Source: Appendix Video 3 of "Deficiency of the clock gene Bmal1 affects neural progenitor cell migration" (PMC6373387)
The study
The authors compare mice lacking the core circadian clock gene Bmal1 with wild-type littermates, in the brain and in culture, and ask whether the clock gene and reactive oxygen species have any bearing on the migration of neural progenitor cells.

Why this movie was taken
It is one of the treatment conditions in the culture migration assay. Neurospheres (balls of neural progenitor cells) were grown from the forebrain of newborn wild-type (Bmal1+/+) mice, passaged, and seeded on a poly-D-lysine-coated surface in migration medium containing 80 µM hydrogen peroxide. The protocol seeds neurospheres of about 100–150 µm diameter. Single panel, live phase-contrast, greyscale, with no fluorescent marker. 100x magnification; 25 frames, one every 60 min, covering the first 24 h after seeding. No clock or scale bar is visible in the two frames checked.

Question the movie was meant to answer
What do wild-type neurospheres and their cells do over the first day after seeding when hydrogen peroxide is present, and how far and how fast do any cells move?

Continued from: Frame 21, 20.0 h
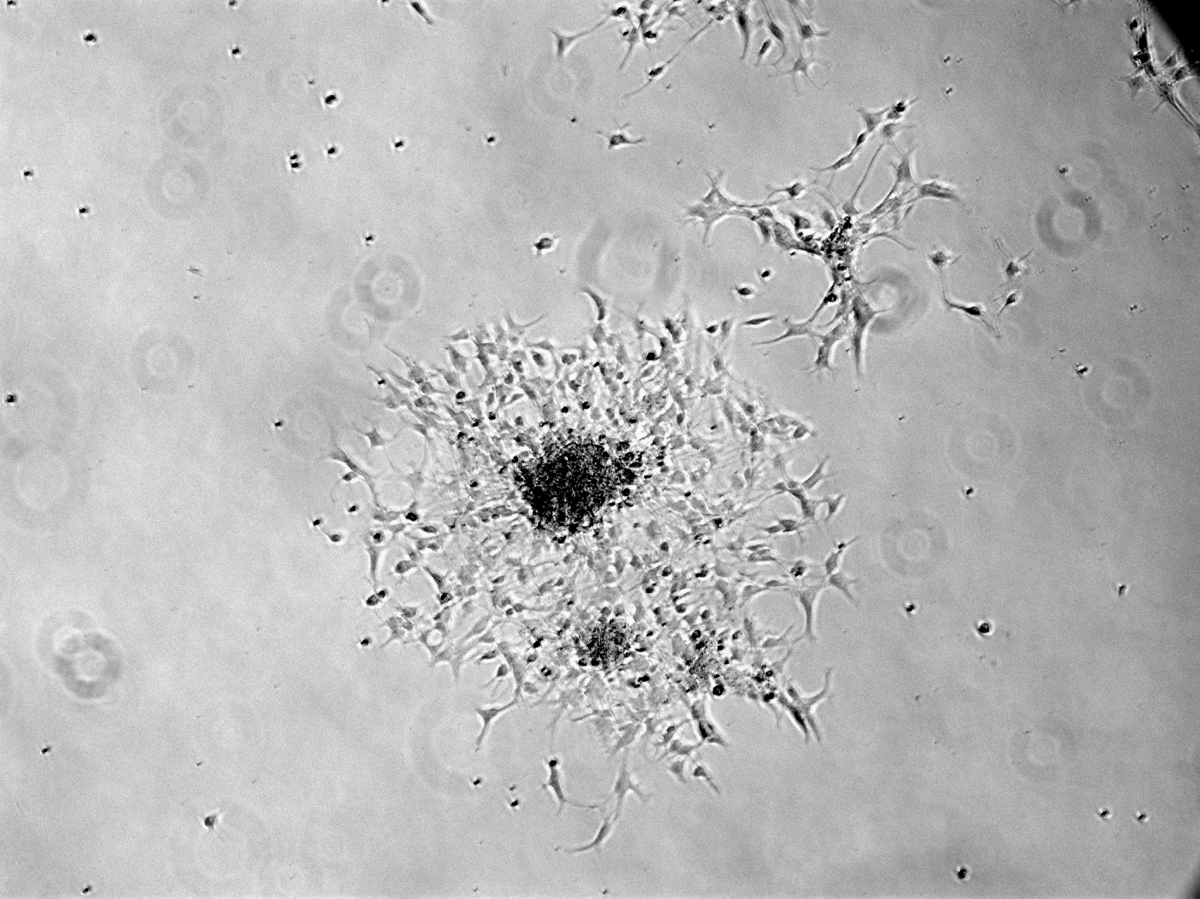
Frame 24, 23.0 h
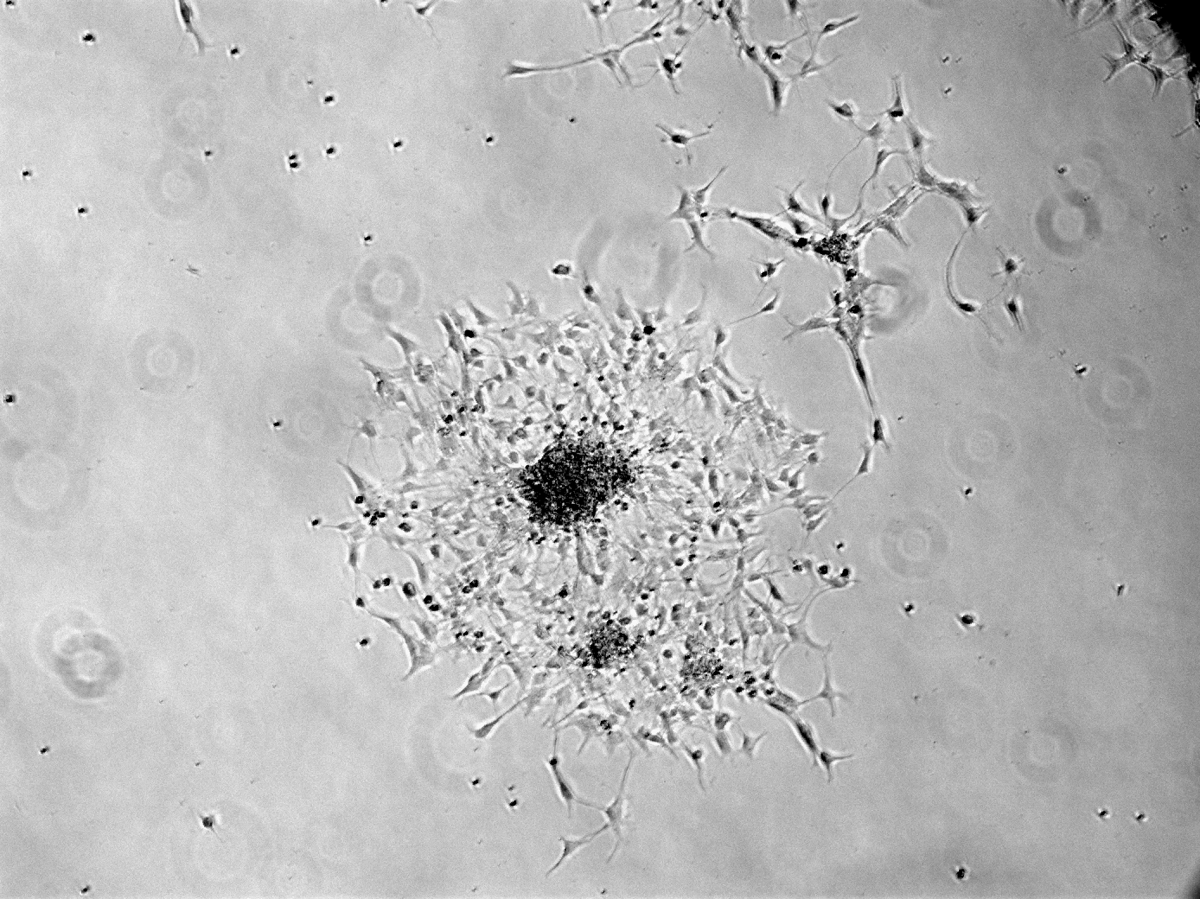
The shared sheet has slowed further, although its cells still move. Its area grows by only about 7% in three hours, roughly half the previous gain. Most of its edge holds its place, and one flank pulls back slightly, while the stretch above the main core still advances by about a quarter of the core's width. The main core's dark area falls by some 5–15%, suggesting that recruitment is low rather than finished and that outward traction is largely balanced by cell-cell contacts. A free star-shaped cell above the sheet crawls steadily for about half a core width, so motility has not failed generally. Untreated wild-type spheres in a sister movie of this study also nearly stop gaining ground in these hours, so the slowing need not be peroxide damage.

The farthest sphere draws its cells into cords. Its lower fan condenses into one arm by 21 h, whose tip advances about a core width and appears to touch the main sheet by 23 h. A separate spindle-cell bridge between them forms by 21–22 h, then opens. One of the trio now seems linked to another arm.

Round, dark cells gather near the sheet's sides; several occupy an edge where a star-shaped cell stood. Some are paired, so division is possible, but detachment or death remains equally open. Dense astrocyte cultures clear 100 µM peroxide within an hour (PMC4677102); a few spheres may take longer, but late toxicity would probably be residual damage.

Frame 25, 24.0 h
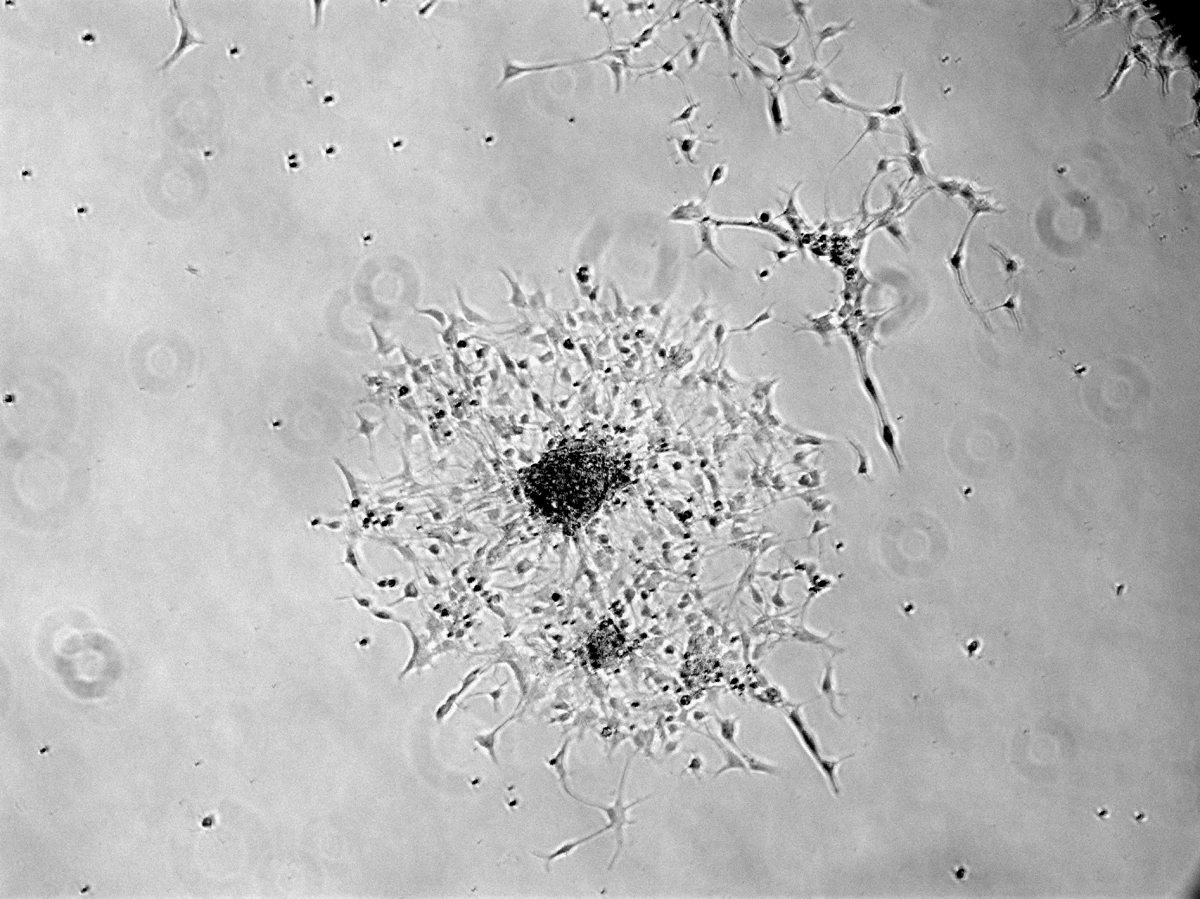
The progenitors end the first day motile but with little net expansion of their sheet, which gains only about 2% in area in the last hour. The core hardly changes, and the edge lies roughly 1.4–2.0 original sphere widths beyond it, as if traction, cell-cell contacts and limited recruitment are balanced.

The link to the farthest sphere fails. The arm's tip ends free and its former lead cell lies beside the sheet, so pulling probably broke weak junctions, and the contact at 23 h was transient. Meanwhile, a chain entering from beyond the view seems to join the farthest sphere's upper branch. In the trio, a cell body apparently slides about 40% of a core width along its process toward the arm, resembling nuclear translocation in migrating neural cells.

Round cells at one edge draw into a clump of small, dark bodies, favouring detachment or death over division there, though without a viability marker this is unproven. Peroxide at 80 µM thus permits extensive migration. In the sister movie of untreated wild-type spheres, cells reach about 1–2 sphere widths as a sparser scatter with fewer contacts, so peroxide has not obviously shortened their reach; one field of each cannot show whether it changes distance or speed.

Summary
Neurospheres spread when progenitors' grip on the coat and actin-driven traction overcome the cell-cell adhesion that keeps them round; a thick ball stores cells that feed the sheet. At 0 h the spheres are compact, with spikes on only one. By 2–5 h the small spheres extend processes and some cells retract toward their core, so cohesion still competes with escape. By 8 h a few cells break free, and bridges link neighbouring spheres.

From 8 to 14 h, three spheres flatten and merge into one sheet, overtaking some earlier leavers; the sheet gains most area at 11–14 h. From 14 to 20 h it opens into a ragged network of star- and spindle-shaped cells while its advance slows. The farthest sphere stays compact until about 12 h, flattens by 13 h, then disperses into branching cords. By 20–24 h net sheet expansion falls to 2–3% an hour or less, although single cells still crawl. A dense core persists, about a third smaller in dark area than the seeded sphere, and dark round bodies accumulate, possibly detached or dying cells.

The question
The movie answers this partly. With peroxide present, wild-type progenitors attach, extend processes (0–5 h), escape sparsely (8 h), then migrate mainly as a connected sheet (11–20 h). At 24 h most of the main edge lies about 1.4–2.0 original sphere widths beyond the core, roughly 140–300 µm if that sphere was seeded at 100–150 µm. The front moves fastest from 8 to 14 h, about 15–25 µm/h, first on one flank and then nearly all round. It slows to 8–13 µm/h or less by 17–20 h, and after 20 h it advances mainly on one side. Merging makes distances below the main core unreliable.

In the study's sister movies, untreated wild-type cells reach about 1–2 sphere widths but as a sparser scatter, whereas Bmal1-deficient spheres make a dense, continuous sheet. The peroxide sheet looks more like the latter, and peroxide has not obviously slowed migration. Sphere number and size differ and each condition is one field, so this is a lead rather than a measured effect.

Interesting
1. The farthest sphere draws cells back, then flattens abruptly at 12–13 h and disperses. Adhesion may have to cross a threshold against cohesion. The sequence is clear; the cause is a guess. Vary coat density, block cadherins or integrins, and compare spheres of different sizes.

2. The main front slows while a dense core remains and free cells crawl. Recruitment from the core or cell-cell restraint may limit expansion more than motility does. Confidence is moderate: untreated spheres also level off after 20 h, which argues against peroxide damage as the sole cause. Track sparsely labelled core and edge cells, map traction, and cut edge contacts with and without peroxide.

3. Dark round bodies in the sheet roughly triple from 14 to 20 h, while its area grows about 1.4-fold, and some clump at one edge by 24 h. This could be delayed death or detachment, with some division elsewhere. Their increase is fairly certain, their identity is not, and similar bodies appear in the catalase-treated Bmal1-deficient movie, so they are not a specific sign of added peroxide. Combine live caspase and membrane-integrity dyes with a nuclear reporter, measure remaining peroxide, and add catalase at different times.

